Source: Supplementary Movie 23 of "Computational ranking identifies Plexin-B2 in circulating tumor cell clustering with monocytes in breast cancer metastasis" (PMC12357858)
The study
The authors study the transmembrane protein Plexin-B2 (PLXNB2) in breast cancer cells and its semaphorin ligands. They remove or knock down these proteins and test what this does to the behaviour of tumour cells, alone or mixed with immune cells, in culture and in mice.

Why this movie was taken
It is the control condition of a four-way comparison, with PLXNB2 present or knocked out in the tumour cells and the semaphorin SEMA4A normal or knocked down in the monocytes. Here MDA-MB-231 human breast cancer cells with normal PLXNB2 are mixed with THP1 human monocytic cells given a non-targeting control siRNA. Tumour cells are green (Luc2-eGFP label) and THP1 cells yellow; the colours are stated for a companion experiment and assumed the same here. By the methods, the mix is 1 tumour cell to 4 immune cells, in wells coated with PolyHema and imaged in an IncuCyte. Single panel, 6 frames; no clock is printed and the frame interval is not given. Scale bar 300 µm; field 1.70 x 1.27 mm.

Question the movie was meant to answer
How are the two cell types arranged relative to each other, and does this change over time?

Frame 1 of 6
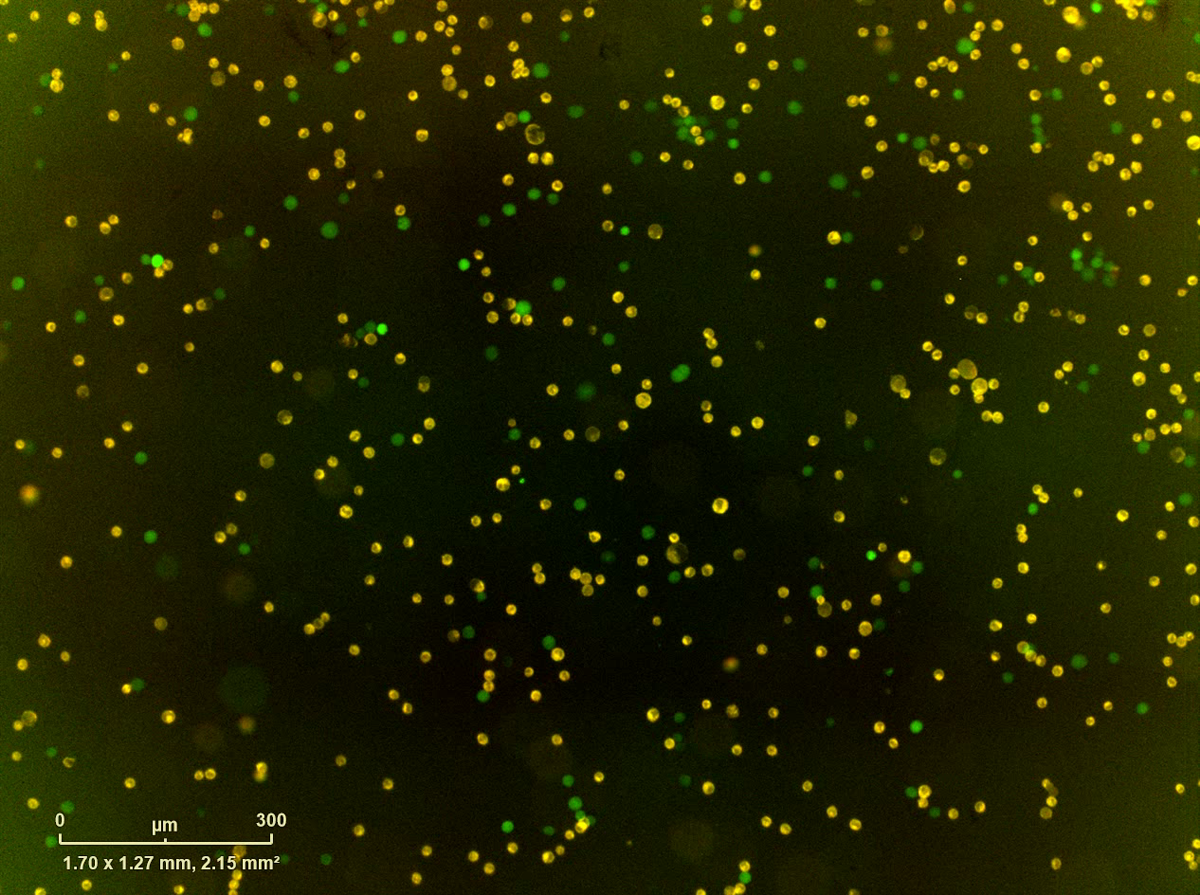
Two cell types that can meet in the blood are sharing a well where neither can get a firm grip. PolyHema blocks attachment and spreading, so MDA-MB-231 cells, normally adherent and elongated, stay rounded much as circulating tumour cells do, while THP1 monocytes naturally grow in suspension. With substrate adhesion removed, cells mainly have each other to hold on to. Cells must first meet, by settling, drifting or crawling weakly, and then surface molecules decide whether the contact lasts. Plexin-B2 on the tumour cell is a receptor for class 4 semaphorins, and monocyte SEMA4A is the candidate partner across that contact. Both are present here, so this control shows what the intact pair can do.

The mixture is still mostly dispersed: round single cells of both types are scattered across the well, with THP1 cells clearly outnumbering eGFP-positive tumour cells, as expected from 4:1 mixing. A few contacts already exist: one tumour cell has several THP1 cells against it, and some tumour cells sit in a loose group with a couple of monocytes. These could be early adhesions, cells never fully separated, or chance neighbours after settling; one frame cannot tell. Tumour cells differ in eGFP brightness, probably through uneven expression and differing focal height.

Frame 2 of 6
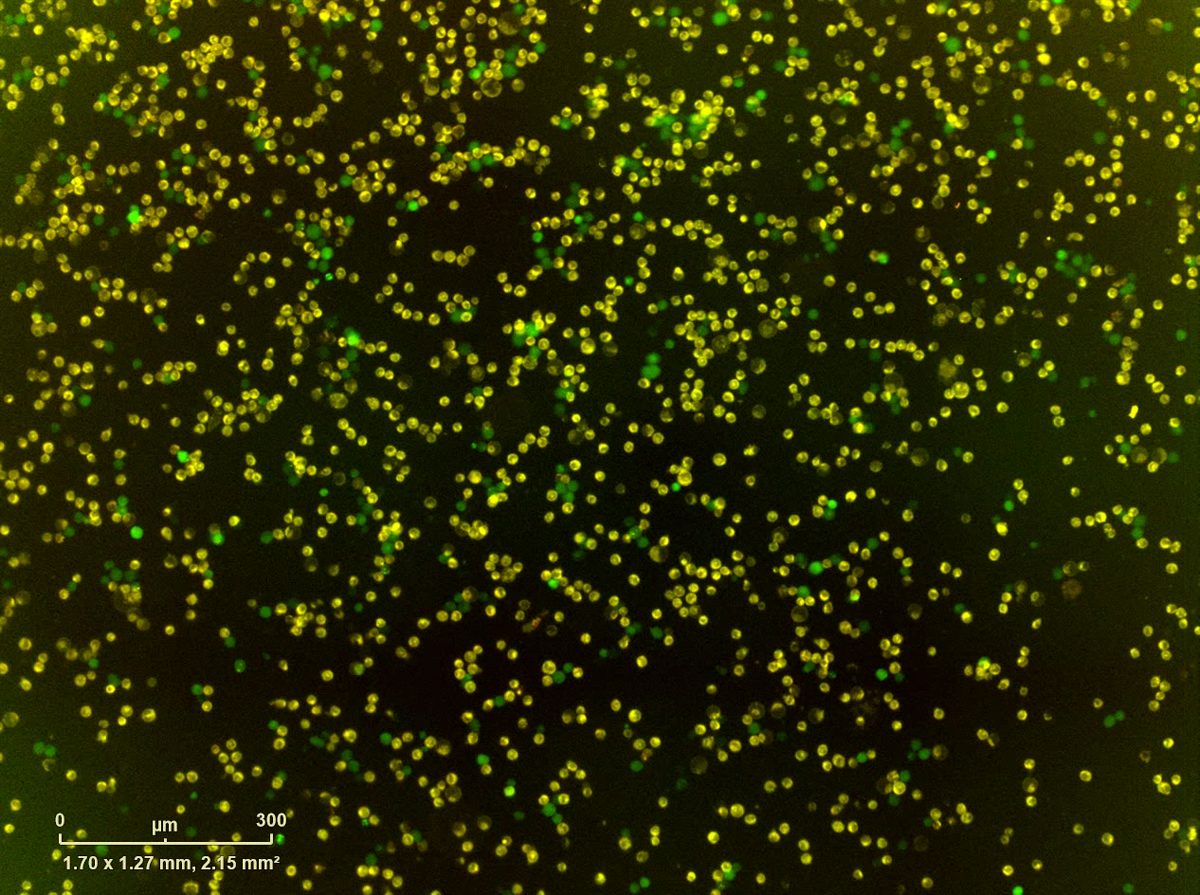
The mixture has probably finished much of its settling, and cells that were suspended now share one crowded layer where they can touch. THP1 numbers in view rise about threefold and tumour cells a little more than twofold. The large faint discs of cells far out of focus have mostly gone, which favours sedimentation over division, although drift could add cells. Larger tumour cells may simply have sunk first. Frame 1 therefore undersampled the well, and its sparseness was partly a matter of unsettled cells.

Crowding brings the first real clustering. The loose tumour group seen earlier is now denser and piled up, with monocytes packed against it. Near where the tumour cell had its THP1 neighbours there is now a larger mixed group; that cell may be in it, but with so many arrivals its identity cannot be followed. THP1 cells also line up in short chains by themselves, so some contact needs no tumour cell. A tumour pair that stayed together has few monocytes touching it, so attachment is not automatic. Chance proximity and Plexin-B2–SEMA4A adhesion cannot yet be separated.

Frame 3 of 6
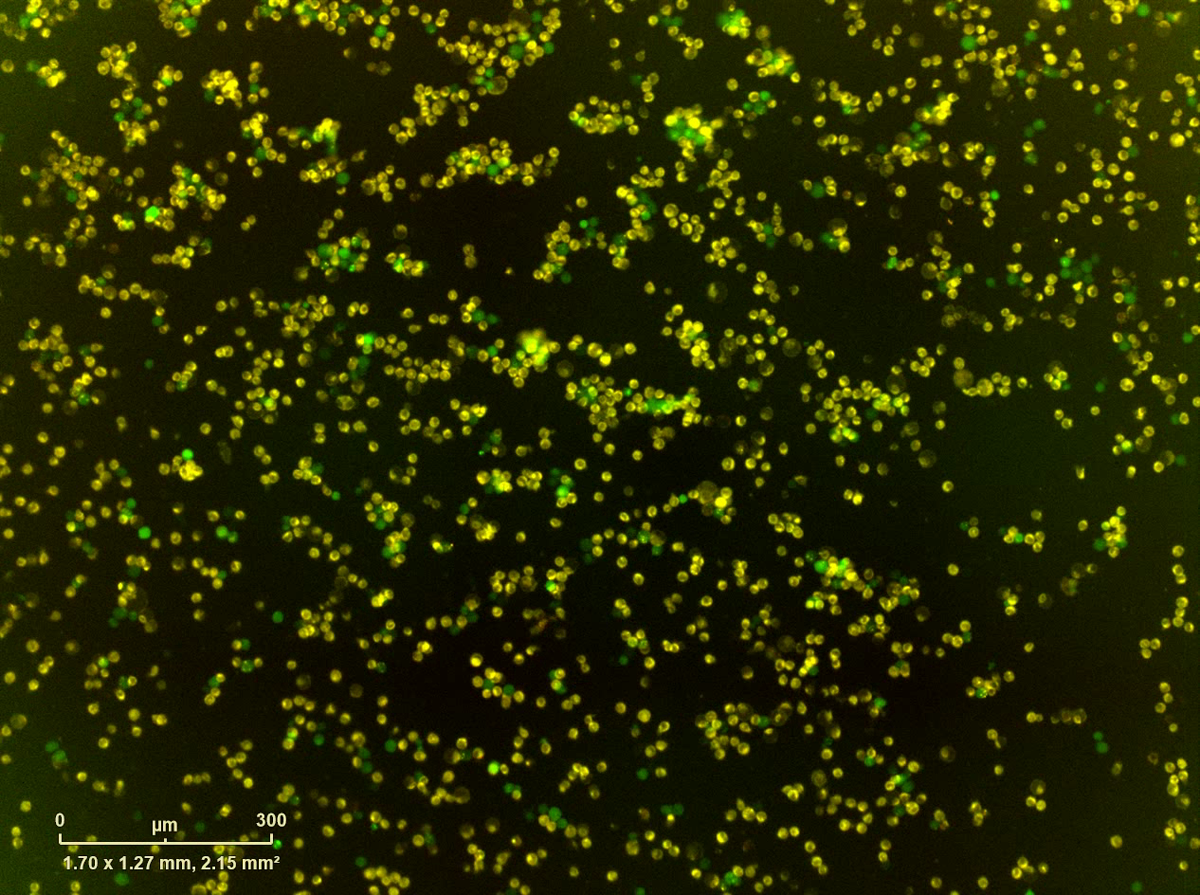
Adhesion is now reorganising the settled layer: neighbouring cells draw together into compact mixed clusters, and cell-free gaps open between them. Cell numbers in view look broadly similar, so this is mainly gathering rather than division or further settling. Around the original tumour group, THP1 cells are packed more tightly, and another mixed group has piled up out of the focal plane, as expected when cells grip each other more than the PolyHema. The tumour pair that had few monocytes probably lies in the nearby group now flanked by them, so its earlier bareness may have reflected too few encounters.

Many clusters contain tumour cells with THP1 cells around or between them, but some are almost entirely THP1. Monocyte–monocyte adhesion, known elsewhere to use LFA-1 and ICAM-1, probably contributes alongside any Plexin-B2–SEMA4A contact. The sparser lower region remains more dispersed, suggesting that encounter rate limits clustering. Drift could bring cells together, but would not by itself explain tight, stacked clusters at many sites.

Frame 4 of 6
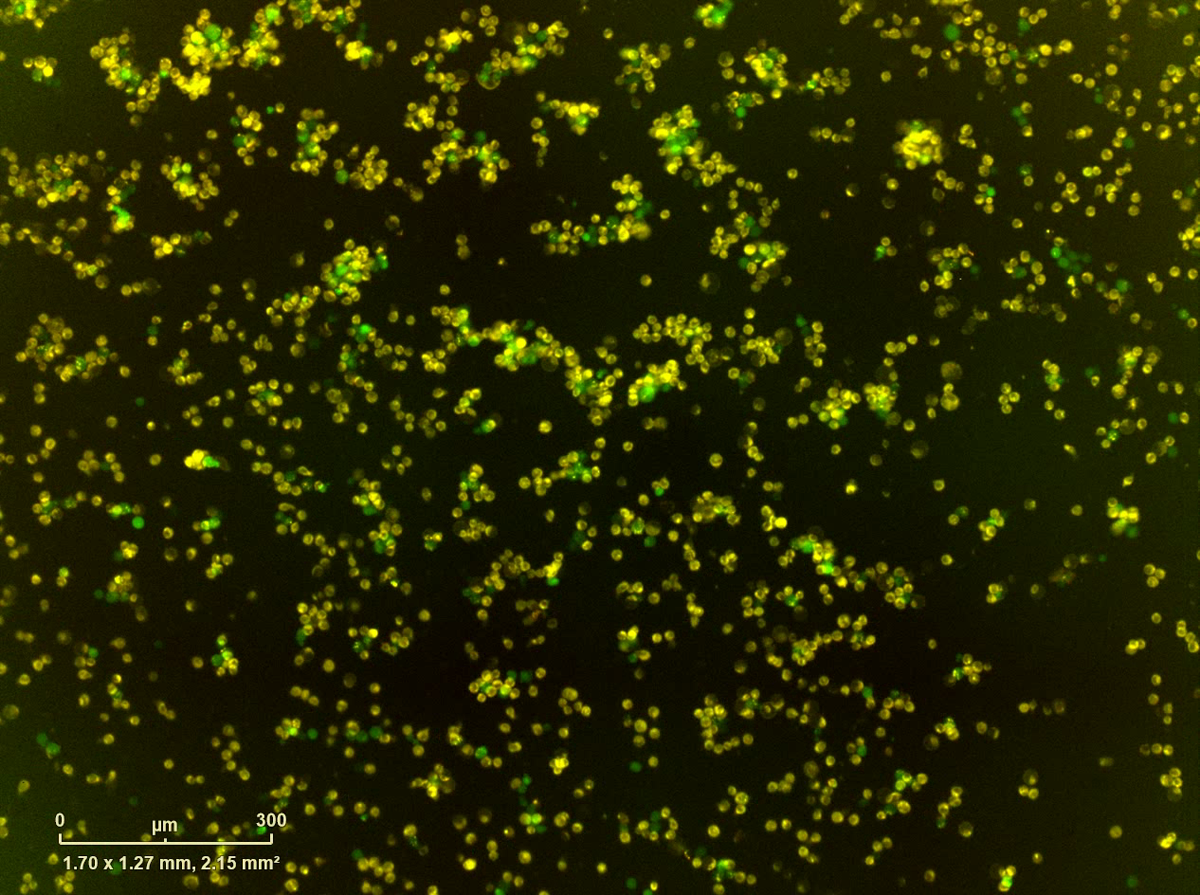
Small clusters are now joining into larger ones, so growth has moved beyond single cells meeting. The piled mixed group near the centre has become linked with its neighbours into one crooked, nearly continuous aggregate, while the tumour-rich string beside it has shortened into a compact clump. Across the cleared gap, a small mixed group appears to have been absorbed by a larger tumour-containing cluster.

A monocyte pair in that gap barely moved once a small shift common to the whole field is allowed for, which argues against bulk flow as the whole cause. Weak crawling by THP1 cells, or pulling between cells already touching, could bring groups into reach, after which adhesion and cortical tension could round them up. Plexin-B2 may contribute to the tension, since B-family plexins can activate RhoA through RhoGEFs in other cells (PMC4138210), but that is untested here.

Tumour cells often lie within clusters, yet some remain at edges, so no strict core and shell has formed. A dense clump dominated by THP1 cells has piled up where a few tumour cells and a strand of THP1 cells lay in frame 3. Two tumour cells still show in it and others may be hidden under bright monocytes, so it is a mixed cluster, perhaps built around tumour cells. The sparser part of the field still holds mainly small groups and singles.

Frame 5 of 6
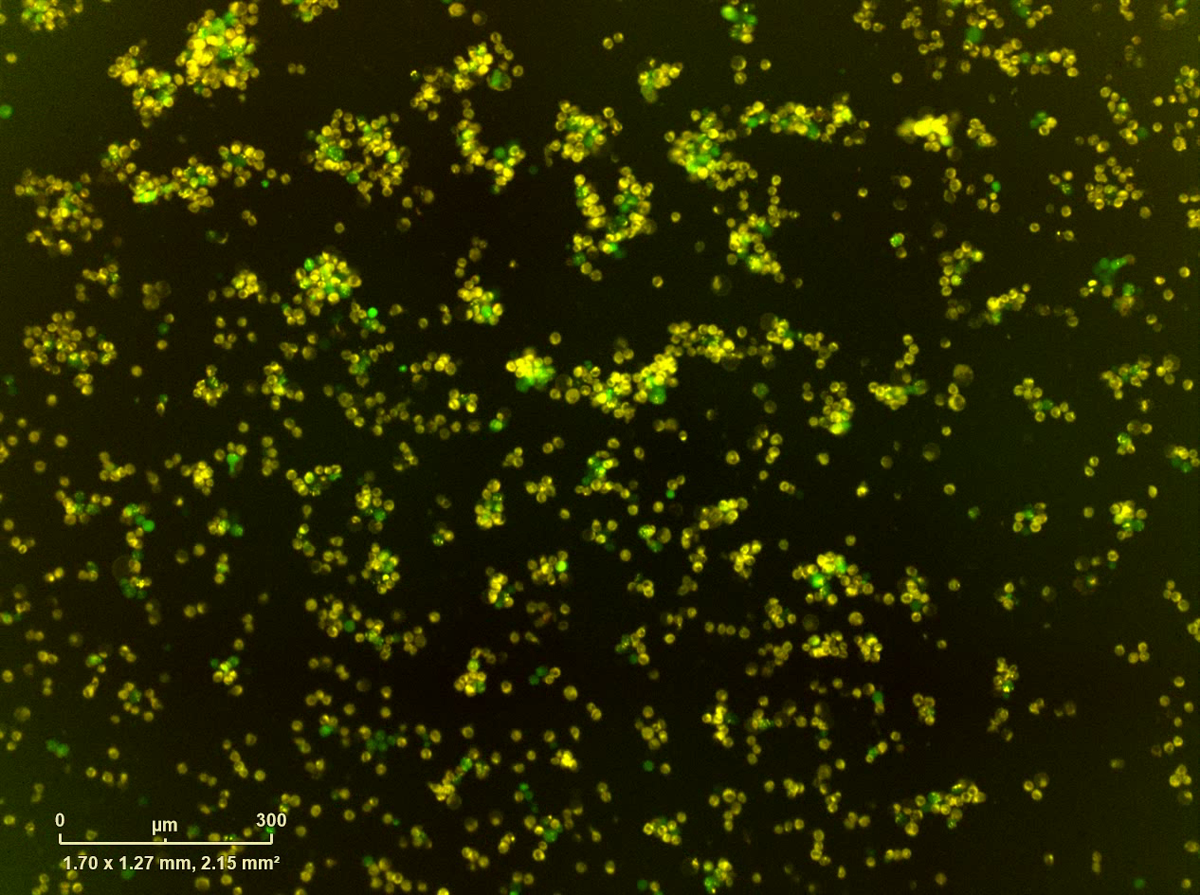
Aggregates are now being remodelled as well as growing: contacts that hold pull cells into compact masses, while weaker bridges give way. The crooked central aggregate has come apart. Its piled portion has rounded into a tight mixed clump, with only a few loosely spaced THP1 cells between it and the rest, and its far end has probably separated as another cluster. Meanwhile its other end has joined the neighbouring tumour-rich clump and the THP1-rich arc beyond. The continuity noted in frame 4 was therefore partly fragile contact, not a firmly fused mass. Cortical contraction pulling against cell–cell adhesion would explain this, although drift could also have parted loose links.

Elsewhere, two neighbouring mixed groups have merged, still around small open spaces. An extended string is now a hook; it either folded, as cells that can rearrange without losing hold would allow, or gained a second arm from nearby cells. The area covered by cells has shrunk a little further, probably because they overlap more within piles. Tumour cells still occupy both interiors and edges, so the two types remain intermixed rather than sorted. Many THP1 cells stay single where the field is sparse. Intact Plexin-B2 and SEMA4A are compatible with this mixing, but this control cannot show that they cause it.

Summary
On PolyHema, MDA-MB-231 cells and THP1 monocytes cannot grip the substrate well, so cell–cell adhesion dominates. With no clock, timing is by frame. In frame 1, both types are mostly dispersed, rounded cells. By frame 2, about three times as many THP1 cells and just over twice as many tumour cells share one plane, probably through settling, and chains and small mixed groups appear. In frame 3, neighbours gather into compact clusters, leaving cell-free gaps. In frame 4, clusters join into larger aggregates. In frame 5, the central aggregate splits, part of it rounding into a compact mass while another part joins its neighbours, so adhesions both hold and fail. Frame 6 repeats frame 5 and adds no later time point. From frame 2 to frame 5, the typical (area-weighted) cluster about doubles in area, from roughly 800 to 1,650 µm², while the area covered by cells falls slightly, as expected if cells gather and pile up rather than multiply. Clusters stay smallest where cells were sparsest, suggesting that encounter rate limits growth. Weak crawling, drift or pulling between touching cells could bring cells together, after which adhesion and cortical tension would compact them. Plexin-B2 meeting monocyte SEMA4A may strengthen tumour–monocyte contacts, but neither protein's activity is visible here.

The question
The two cell types go from dispersed to intermixed. Mostly separate cells in frame 1 become small mixed groups in frame 2, compact clusters in frame 3, and fewer, larger aggregates in frames 4 and 5. Nearly all large aggregates contain tumour cells with THP1 cells around and between them, but tumour cells also sit at edges and no consistent core and shell forms. About a third of THP1 cells have no close neighbour in frame 5. The movie answers the descriptive question clearly, though rates are unknown and the frame 1–2 change is confounded by settling. It cannot show whether Plexin-B2 or SEMA4A causes this. In the three companion movies cells also gather, into smaller clusters, but those fields hold only about half as many THP1 cells once settled. Where local density is similar, the control's clusters are only somewhat larger, and were mostly so already in frame 2, so the comparison needs density-matched replicate fields.

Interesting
First, THP1 cells form chains and small groups by themselves, yet nearly every large cluster contains a tumour cell. The dense, THP1-dominated clump of frame 4 piled up where tumour cells already lay. At this mixing ratio chance alone would put a tumour cell in most large clusters, so this does not prove that tumour cells seed them. I am fairly confident of the observation, less of its meaning. Culture THP1 alone at matched density, with and without LFA-1 or ICAM-1 blockade.

Second, one tumour-cell group stays relatively poor in monocytes across frames 1–5, although THP1 cells lie close by. These cells may prefer one another; in transfected fibroblasts Plexin-B2 itself gives moderate homophilic adhesion (PMC1215486). They could instead have little surface Plexin-B2. Confidence in the cause is low, because cell identity is not tracked and dim or overlying monocytes could be missed. Track single cells and stain for Plexin-B2 and CD44.

Third, the central aggregate connects in frame 4 and separates in frame 5, with only a few loose THP1 cells left between the parts, suggesting that contraction or drift can overcome weak bridges. Confidence in the separation is moderate; its cause is a guess. Image faster, inhibit ROCK or myosin II, and apply gentle shear to measure bond strength.

